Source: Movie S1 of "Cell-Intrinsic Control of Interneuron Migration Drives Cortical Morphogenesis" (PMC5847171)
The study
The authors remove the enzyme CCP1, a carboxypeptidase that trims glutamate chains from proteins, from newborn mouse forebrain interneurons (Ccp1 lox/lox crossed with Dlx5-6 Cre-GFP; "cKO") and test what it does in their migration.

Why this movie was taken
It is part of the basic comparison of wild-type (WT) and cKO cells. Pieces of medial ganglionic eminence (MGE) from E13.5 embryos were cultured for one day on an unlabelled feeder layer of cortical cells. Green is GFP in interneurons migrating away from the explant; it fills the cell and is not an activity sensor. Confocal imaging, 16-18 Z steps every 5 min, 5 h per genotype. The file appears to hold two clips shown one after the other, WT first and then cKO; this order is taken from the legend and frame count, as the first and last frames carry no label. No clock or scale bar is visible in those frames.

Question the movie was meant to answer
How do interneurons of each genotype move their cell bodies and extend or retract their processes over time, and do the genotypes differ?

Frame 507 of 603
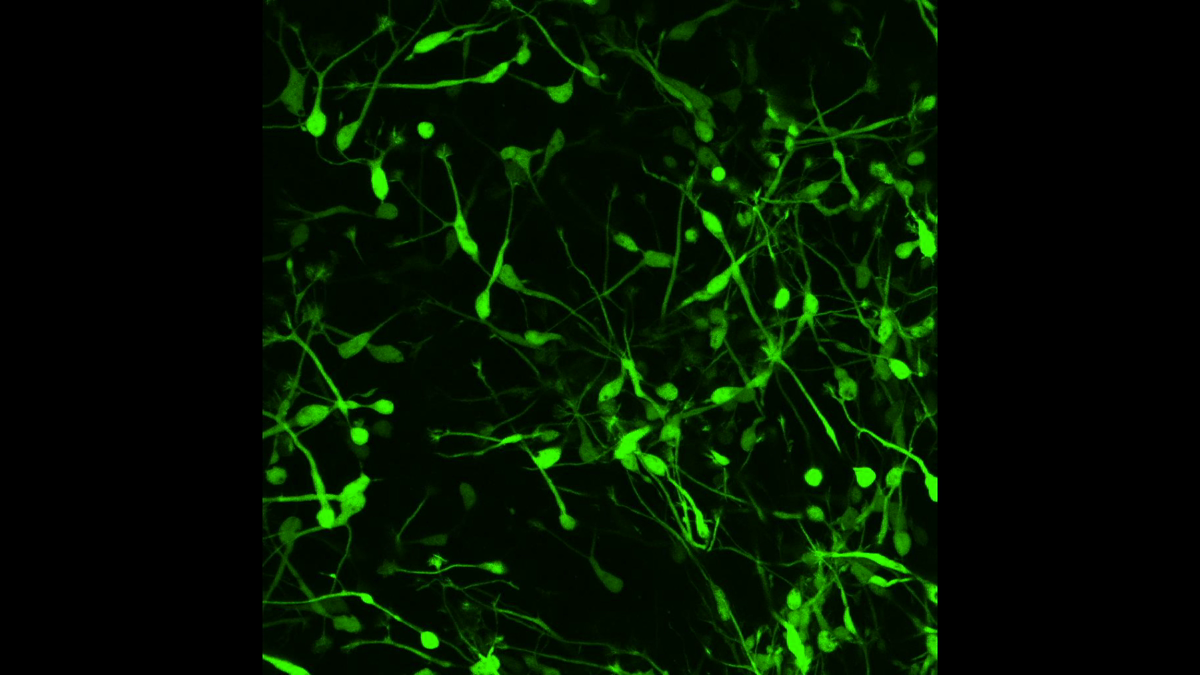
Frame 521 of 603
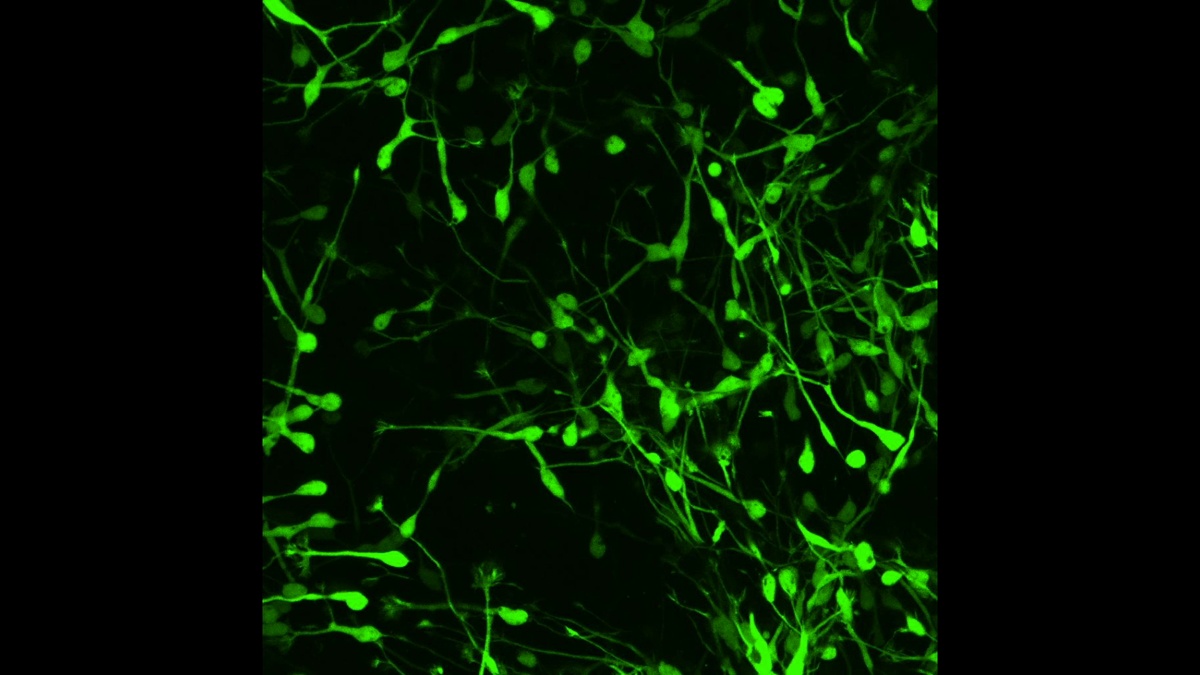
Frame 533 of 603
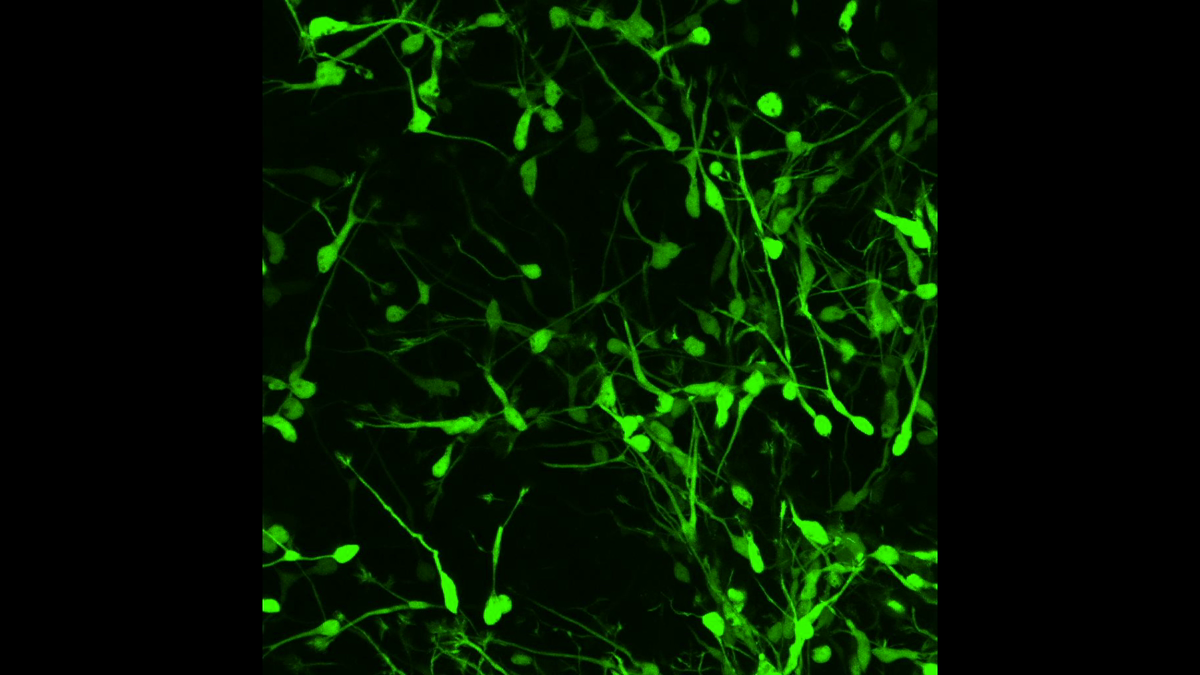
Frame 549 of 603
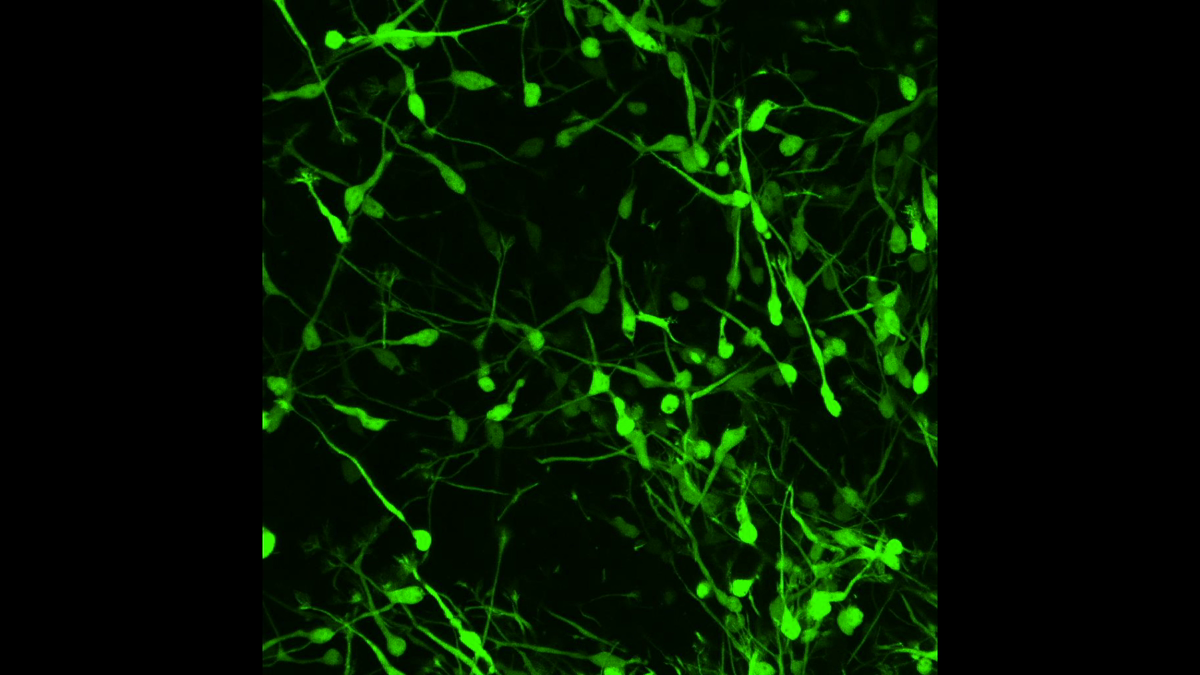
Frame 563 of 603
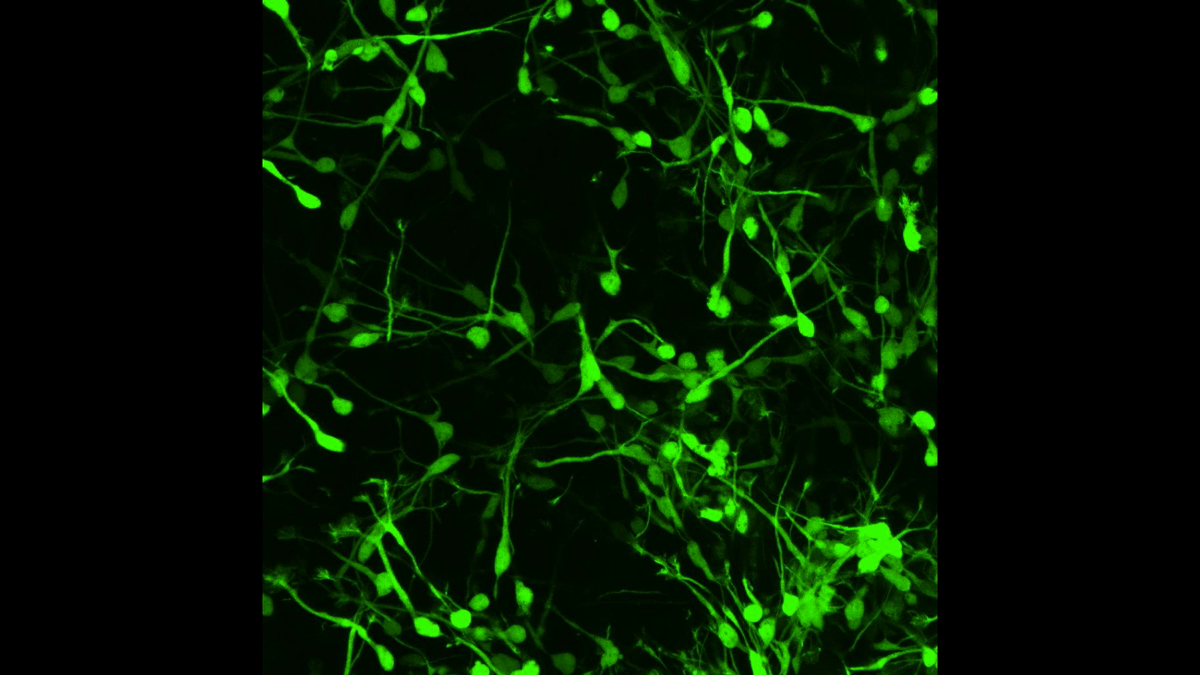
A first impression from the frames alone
Visible interneuron number climbs strongly in the cKO field but stays nearly flat in WT. Seen and counted earlier: detectable cKO somata rose from about 60 to about 95, mostly in this interval, against roughly 34-41 in WT. Inference: a change in pausing could increase the flow of cells entering a region without obviously changing the look of an individual jump. The cKO field started denser, explant distance is unknown and there is one field per genotype, so a genotype cause is weakly supported.

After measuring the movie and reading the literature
Normal and mutant neuron fields both fill up
Visible young neurons increase over five hours in 3 of the 4 fields counted, including the normal one, and fail to increase in one of the three mutant fields, so the rise is not tied to the mutation and the normal field was called flat only because its dimmer newcomers were missed.

The test that a genotype claim needs, replicated explants matched for size and distance, cannot be run: there is one normal field. The margin-flow test that I could run came out inconclusive.

Young cortical interneurons leave a piece of ganglionic eminence and wander over unlabelled cortical cells. The first reader saw their number climb in the CCP1-mutant field and stay level in the normal one, and suggested that altered pausing raises cell flow.

Title cards confirm the clip order. The mutant rise is real: automated counts go from 112 to about 160, steepest in the named interval, at every brightness threshold. By hand, counting shuffled, rotated quadrants before reading the key, the mutant field held 107, 128 and 174 cells, with most of the rise after frame 513.

The normal field was not flat. It held 30, 58 and 66 cells, rising in 4 of 4 quadrants. That is 2.2-fold against 1.6-fold in the mutant, a difference not beyond chance (z = 1.2). The mutant's absolute gain was larger (+67 against +36), and automated counts also give it the steeper slope, but that detector mistakes early normal growth cones for cells and misses clumped mutant cells. Counting only very bright objects returns 38, 43, 31 for the normal field, close to the first reader's figures.

Two further mutant clips were counted the same way. With vehicle the number did not rise (68 to 70); with the MLCK inhibitor ML7 it did (85 to 131). So 3 of 4 fields fill, and the mutation is neither needed nor enough. By the paper's Figure 2M, ML7 restores long pauses, so the mutant field with short pauses stayed level and the one with long pauses filled, opposite to the suggested link. With one field each this weakens it, no more.

What is seen is the rise; its cause is untested. Cells streaming from an explant into a fixed window is the likeliest reason. Linked detections entering at the margins outnumber those leaving in both clips (64 to 47 normal, 88 to 78 mutant), but neither difference is significant (p = 0.13 and 0.48), both are smaller than the gain in cells, and exits exceed entries late on. Cells coming into focus may contribute: the mutant image changes abruptly at frames 427-441, though before the claimed interval, and slow drift in depth cannot be excluded.

The source paper plots no cell number in explant fields but already argues from brain sections, simulations and corridors that shorter pauses increase cell flow. The nearest other paper, PMC7642122, describes normal interneurons filling the field in this assay. Nothing new is left beyond four unreplicated counts.

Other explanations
1. Shorter pauses in cKO raise inflow (the reader's inference). For: the paper finds shorter pauses and more cells reaching the cortex in vivo; absolute gain and automated slope are larger in cKO. Against: WT also fills; among the mmc4 clips the result is opposite to the prediction. Figure 2M shows ML7 restores long pauses in cKO (about 28 v 12 min/h, read from the bars), yet the ML7 field filled (85 to 131) and the short-pause DMSO field did not (68 to 70). One field each, so not a refutation. About 7% as main cause.

2. Focus or Z change brings cells into view. For: abrupt change in the cKO image at frames 427-441, mean signal 18.6 to 16.8 and back; mid-brightness detections rise in cKO (37 to 62) and WT (27 to 36); many interior births. Against: that jump precedes the claimed window; sharpness (cKO 0.11 to 0.10, WT 0.12 throughout) and background change little; bright cKO detections also rise (71 to 91). Slow Z drift or cells moving in depth cannot be excluded, since only projections are shown. About 20% as main cause of the rise.

3. Counting threshold. It explains why WT looked flat, not the cKO rise.

4. Random variation between fields, or division. Field-to-field variation is large (folds 1.0-2.2). Migrating interneurons are postmitotic (established knowledge; division not screened). About 8% together.

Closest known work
Nearest: PMC7642122 (JNK and interneuron migration; opened, passages). Same MGE-explant-on-cortical-cells assay; its control movie legend says interneurons 'robustly migrate from the margin of the MGE explant to fill the field of view'. Same: field filling in normal cells. Differs: E14.5, 12 h, no CCP1, no count found in the passages read.

PMC5847171 (source, opened): already proposes that altered pausing raises cell flow; differs in measuring it in brain sections, simulations and corridors, not explant fields.

PMC9642031 (PCDH19; opened, passages): MGE explants in Matrigel; measures distance from explant edge and normalises counts, a correction lacking here; no CCP1.

PMC4522564 and others: openings only.

Left as new: nothing beyond unreplicated counts in four fields.

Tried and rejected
First detector marked growth cones and crossings; kept only as a threshold series. Second detector still over-marks WT growth cones and under-marks cKO clumps, and under-counts the dimmer mmc4 clips (ML7 84 v 131 by hand in the last frame), so hand counts carry the conclusion.

Margin flux from linked detections: differences not significant (p = 0.13 and 0.48), with many interior births and losses (WT 120/125, cKO 205/199), which I think are partly detection flicker; not used as proof of inflow. My earlier idea that a denser start explains the larger gain is dropped, because starting density does not order the four folds. No conversion to micrometres (no scale bar). A matched-explant flux test cannot be run on these files.

